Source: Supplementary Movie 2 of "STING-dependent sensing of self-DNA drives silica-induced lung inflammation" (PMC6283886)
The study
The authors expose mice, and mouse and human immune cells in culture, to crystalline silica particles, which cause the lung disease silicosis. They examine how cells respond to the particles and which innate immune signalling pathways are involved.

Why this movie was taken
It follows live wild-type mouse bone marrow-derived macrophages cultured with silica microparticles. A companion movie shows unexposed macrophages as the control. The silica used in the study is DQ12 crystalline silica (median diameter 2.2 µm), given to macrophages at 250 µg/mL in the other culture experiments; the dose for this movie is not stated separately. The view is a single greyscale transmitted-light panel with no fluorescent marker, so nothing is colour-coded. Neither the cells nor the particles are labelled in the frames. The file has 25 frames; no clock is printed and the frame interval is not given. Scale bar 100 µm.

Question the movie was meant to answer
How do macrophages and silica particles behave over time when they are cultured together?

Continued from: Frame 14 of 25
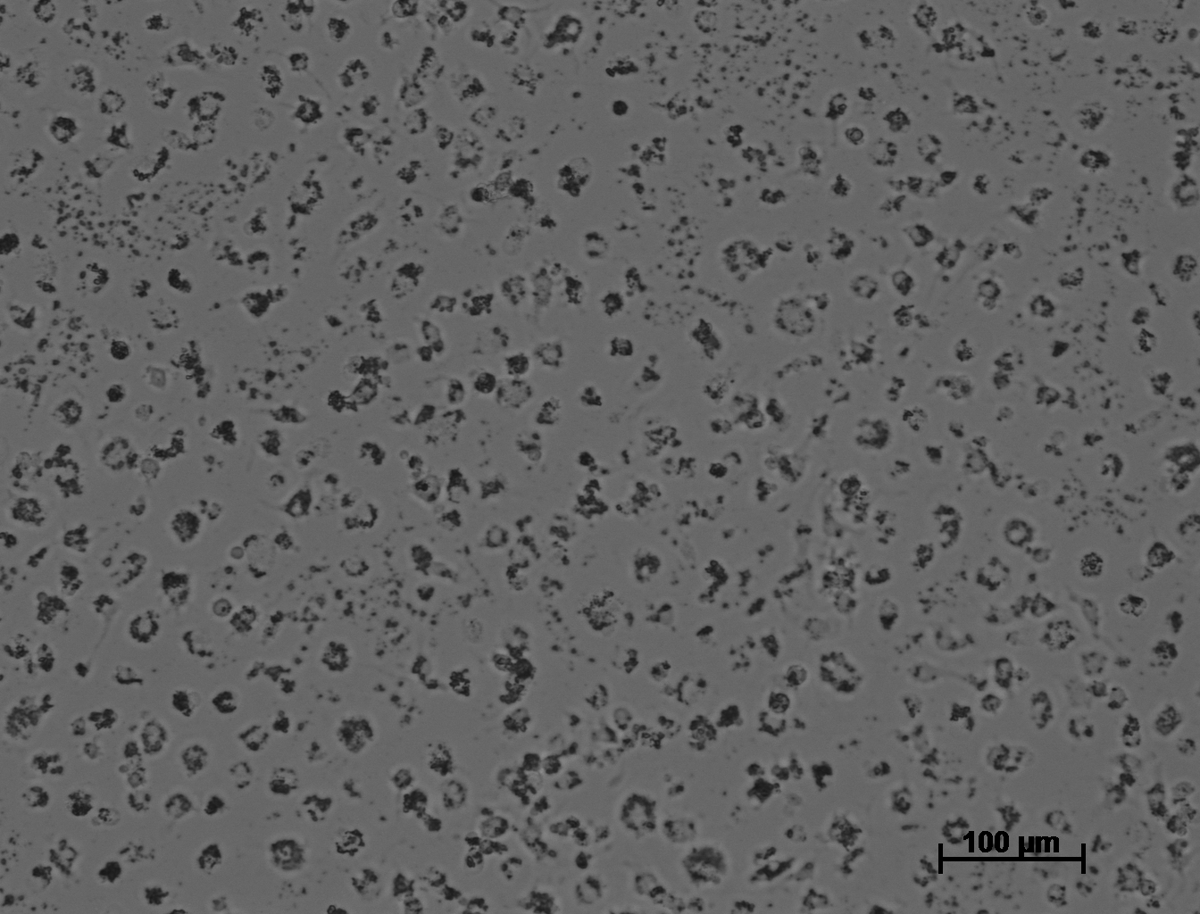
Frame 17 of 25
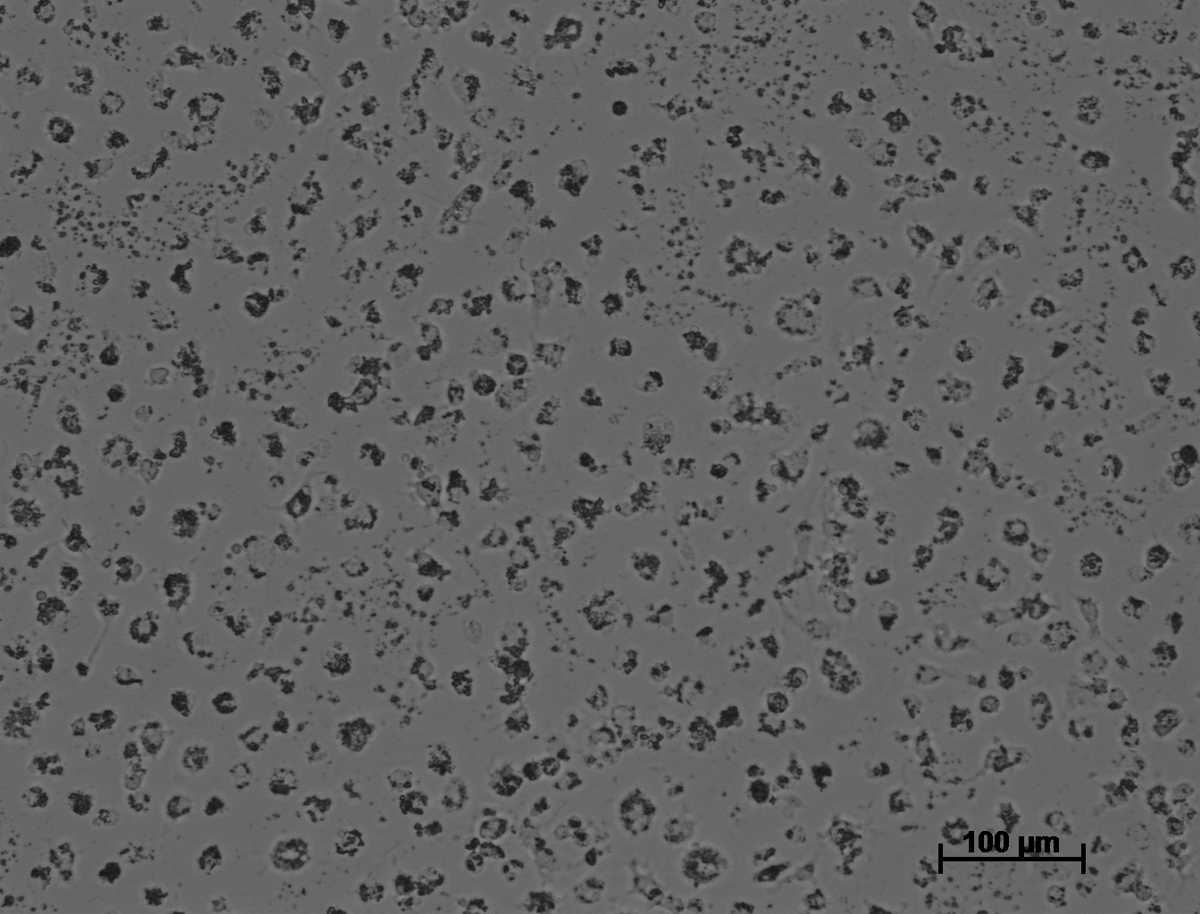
Most loads in the culture now hold still, about four in five between consecutive frames, while individual macrophages keep failing. Above the centre, a ring-shaped cell contracts into a small dense load with a pale bubble beside it. At the right edge, a loaded ring changes quickly into a smooth dark sphere with a small bubble, next to a separate clump. Near the centre, a load compacts and then a pale, granular disc about 20 µm across balloons over it. All three repeat the order of contraction followed by membrane swelling, which makes lysis likelier than re-spreading.

The earlier collapses show no recovery: in the lower left, the notched mass keeps the same arrangement of grains, and its neighbour keeps a pale blister. Pale, granular ghosts also persist, as expected for uncleared remnants.

A minority of cells remain active. The upper round cell alternates between round and elongated shapes, a rounded cell in the upper left turns its silica into a ring, and in the lower left a capped cell spreads its silica into a crescent. In the lower centre, one loaded cell rounds against two dark spheres without visibly engulfing them. Patches of loose silica remain.

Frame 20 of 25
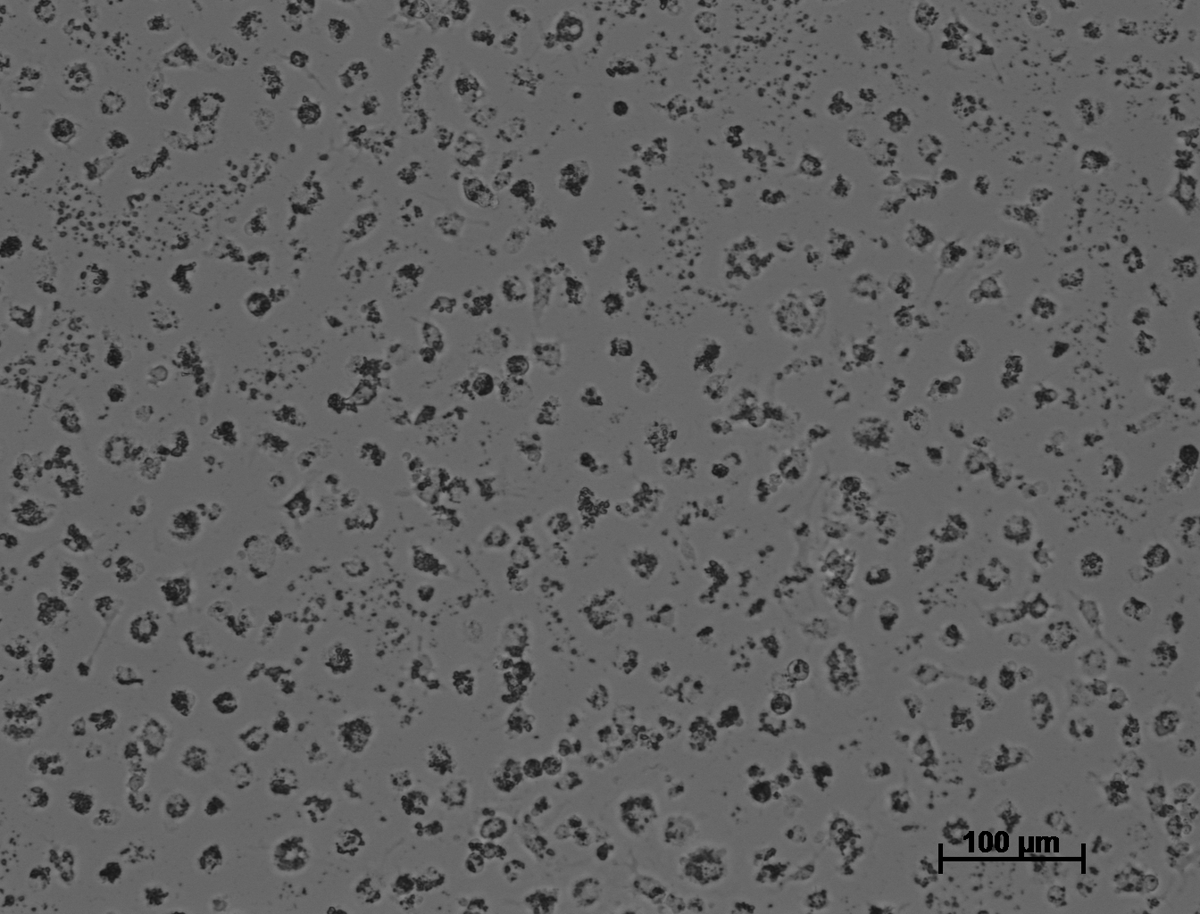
The loaded macrophages continue to fail one at a time rather than as a wave. In the lower right of centre, the upper cell of a rounded pair, already pale-edged, becomes a smooth, clear balloon with its silica crowded to one side; the silica changes position inside it from frame to frame, so it probably lies within the envelope. Its round partner keeps its outline and also shifts its grains. Lytic swelling fits, but a large bleb of a living cell is possible.

The pale disc near the centre fades over two frames and leaves its grains fixed in place, which now favours lysis. Left of centre, beside two dark spheres, a small oval cell darkens, shows a bubble and then gives way to scattered grains, while a broad, thin cell under the spheres pulls back to a pale disc with grains at its edge. Right of centre, a sharp-edged cell condenses and bulges into several bubbles. Near the left edge, a compact dark cell puts out one bubble and is left with a pale bulge.

In the upper left, a star-shaped loaded cell becomes a dark sphere. A load near the centre turns and shifts, probably carried by a living cell. Patches of loose silica remain.

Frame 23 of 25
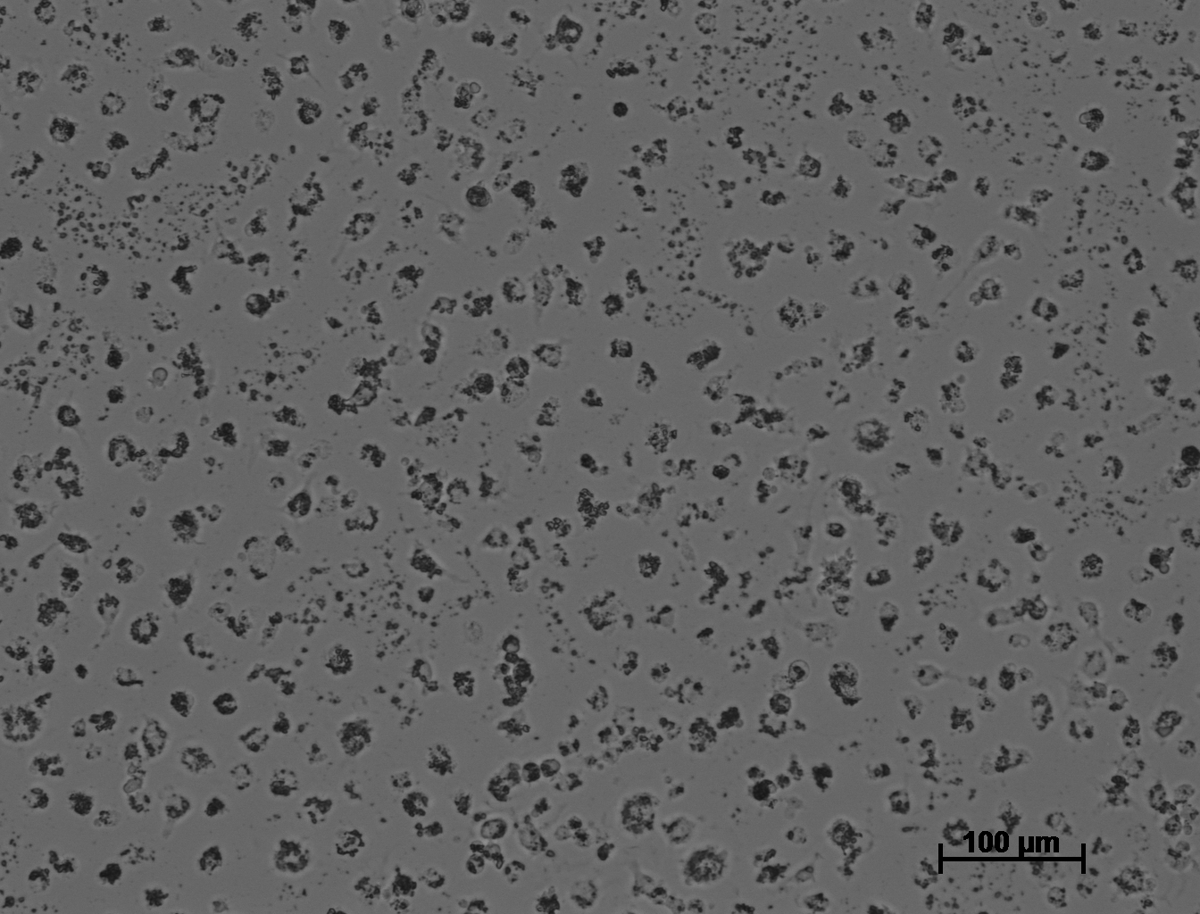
The silica-laden macrophages keep collapsing individually while their neighbours barely change, so damage or detachment still strikes cell by cell. The broad granular disc right of centre draws in to a compact cluster. Later, an elongated ring in the lower right of centre condenses into a dense crescent, a pale ring farther right shrinks into a dark body, and in the upper right two loaded cells contract, one with a bubble and one inside a pale envelope. Each collapse takes about one frame interval, faster than the cells cleared silica, which suggests abrupt cortical contraction or loss of adhesion.

Two earlier contractions now look terminal. The dark sphere in the upper left loses its smooth outline, becomes a notched, granular cluster and stops moving; right of centre, the bubbled cell leaves grains beside a pale swelling and also becomes fixed. The ballooned cell stays swollen, with silica still changing position inside it beside its round partner, so a brief bleb is less likely, but rupture is not visible.

Some macrophages still remodel: a spindle-shaped cell at the upper right trails a long process, and the upper round cell again alternates between elongated and round. Patches of loose silica persist.

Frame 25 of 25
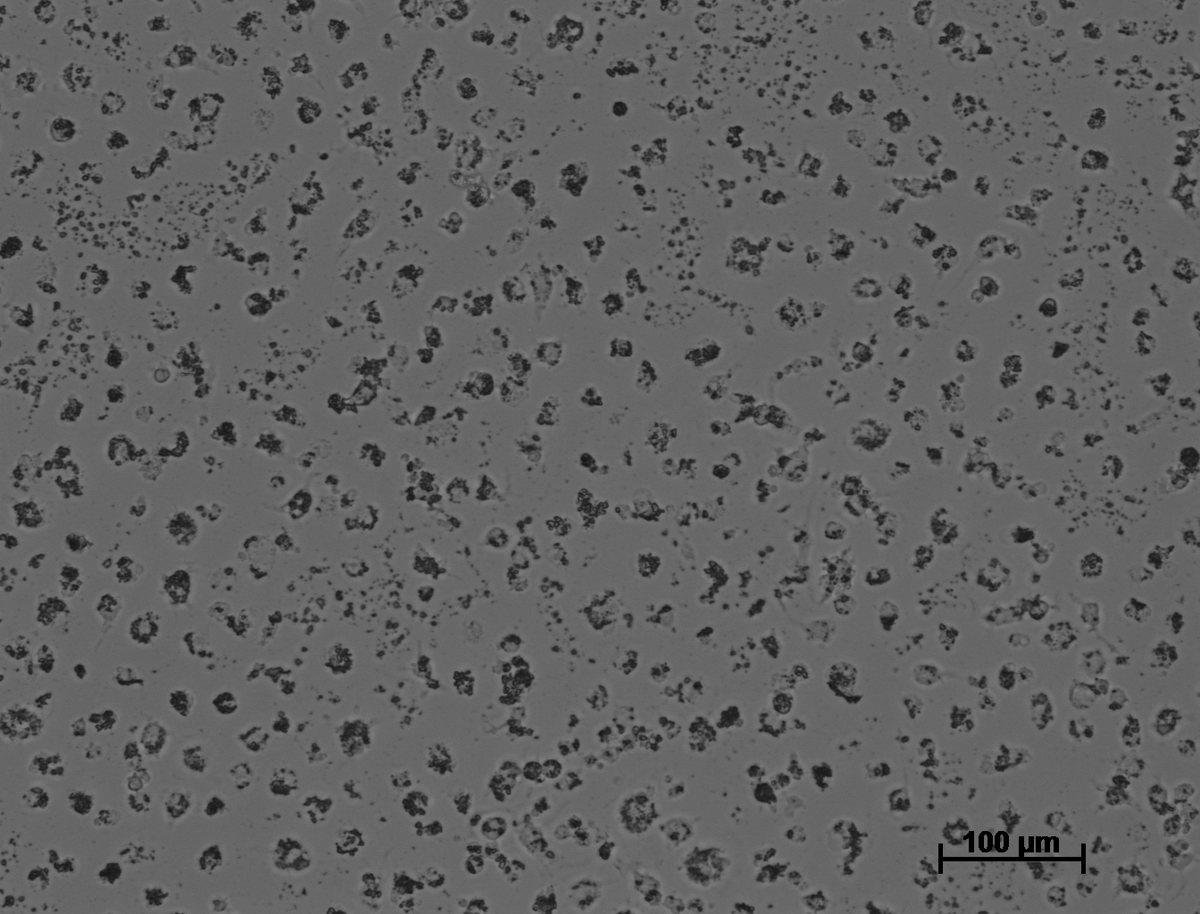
The ballooned macrophage finally loses its smooth envelope. In one frame interval the pale swelling collapses to irregular grains, while its round partner stays in place. After such prolonged swelling, membrane rupture is the likeliest cause. Its silica remains clustered there, potentially available to another phagocyte, but no transfer is visible. Left of centre, one of two long-lived dark spheres likewise breaks down to an irregular cluster.

Other cells are entering the same sequence. In the lower right, one load is pushed into a column beside a newly swollen pale outline, and a thin spread cell draws together and then rises as a pale dome with grains at its rim. In the upper right, two cells contract into sharp-edged dark bodies. Beside them, the spindle cell keeps its long process and broadens into an arch of silica, and the upper round cell is still changing shape, so some macrophages remain active.

By the end, the macrophages have gathered most silica within their reach into dense, probably internal loads, and nearly nine in ten loads hold still between the last two frames. Loose patches persist. Stillness suggests that many carriers are dead or quiescent, but the death pathway and silica's causal role cannot be established from this movie alone.

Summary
Mouse bone marrow-derived macrophages act here as phagocytes that gather indigestible silica. In frame 1, grains lie scattered over nearly the whole substrate among spread and rounded cells. By frames 2–4, the macrophages have concentrated most grains into cell-sized clusters, crescents and rings around smooth, probably nuclear, centres. Some round cells that start clear inside later carry grains within their outline, which favours engulfment. Gathering slows and is nearly finished by about frames 8–11, and patches of loose grains persist to frame 25.

From frame 6 onward, individual loaded cells collapse in a recurring order: a ring of silica contracts within about one frame interval, membrane often bulges as a bubble or pale balloon, and the grains then stop moving. Meanwhile the share of loads that hold still between frames rises from about a third (frames 3–4) to nearly nine in ten (frames 24–25). In other work, silica leaks phagolysosomes in these macrophages (PMC9969097), and cessation of movement with swelling marks pyroptotic death (PMC5682879); neither is shown here. No clock or frame interval is given, so timing is by frame only.

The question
The movie answers the question partly. Macrophages collect silica early, turning dispersed grains into cell-associated loads by frame 4, with slower tidying until about frame 11. They rearrange and carry the cargo, then most become stationary. Collapses occur at different times (frames 6–25), without one synchronous wave of death. Being round is not the same as dying: one round cell in the upper centre keeps changing shape and shifting its silica throughout.

Engulfment is inferred, because transmitted light cannot fully separate internal from attached grains. Death, its pathway and reuptake of released silica are not demonstrated. The unexposed companion movie limits the causal claim: those macrophages also lose their spread shapes, round up or fragment, and become mostly still by the end. Silica may speed or change this decline, but the two movies differ too much in contrast to compare rates.

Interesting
1. Loose silica persists beside loaded macrophages (frames 4–25), at the upper left and right and in smaller patches lower down. The cells may be full, arrested or locally too sparse; alternatively, these grains may adhere strongly or sit on thin cells or remnants. The persistence is clear, the cause unknown. Adding fluorescent beads late, varying the dose and labelling membranes would separate these.

2. Contraction followed by ballooning and arrest recurs. A large ring in the upper centre contracts at frame 12, balloons at frame 13 and is unchanged from frame 14 to the end; a load near the centre does the same at frames 16–20. I am moderately confident that these cells die by lysis. A membrane-impermeant dye, a lysosomal-integrity reporter and gasdermin D-deficient cells would test it.

3. Cells fail at very different times although all meet silica together. In a mouse macrophage line, a single amorphous silica particle could kill but death became more frequent as particles per cell increased (PMC3032735), so load may set the timing here. One cell stays ballooned for several frames before its envelope disappears (frames 18–24), whereas the round upper-centre cell stays active to the end. Measuring grain load per cell against time of collapse, with labelled silica to follow any transfer, would test this.

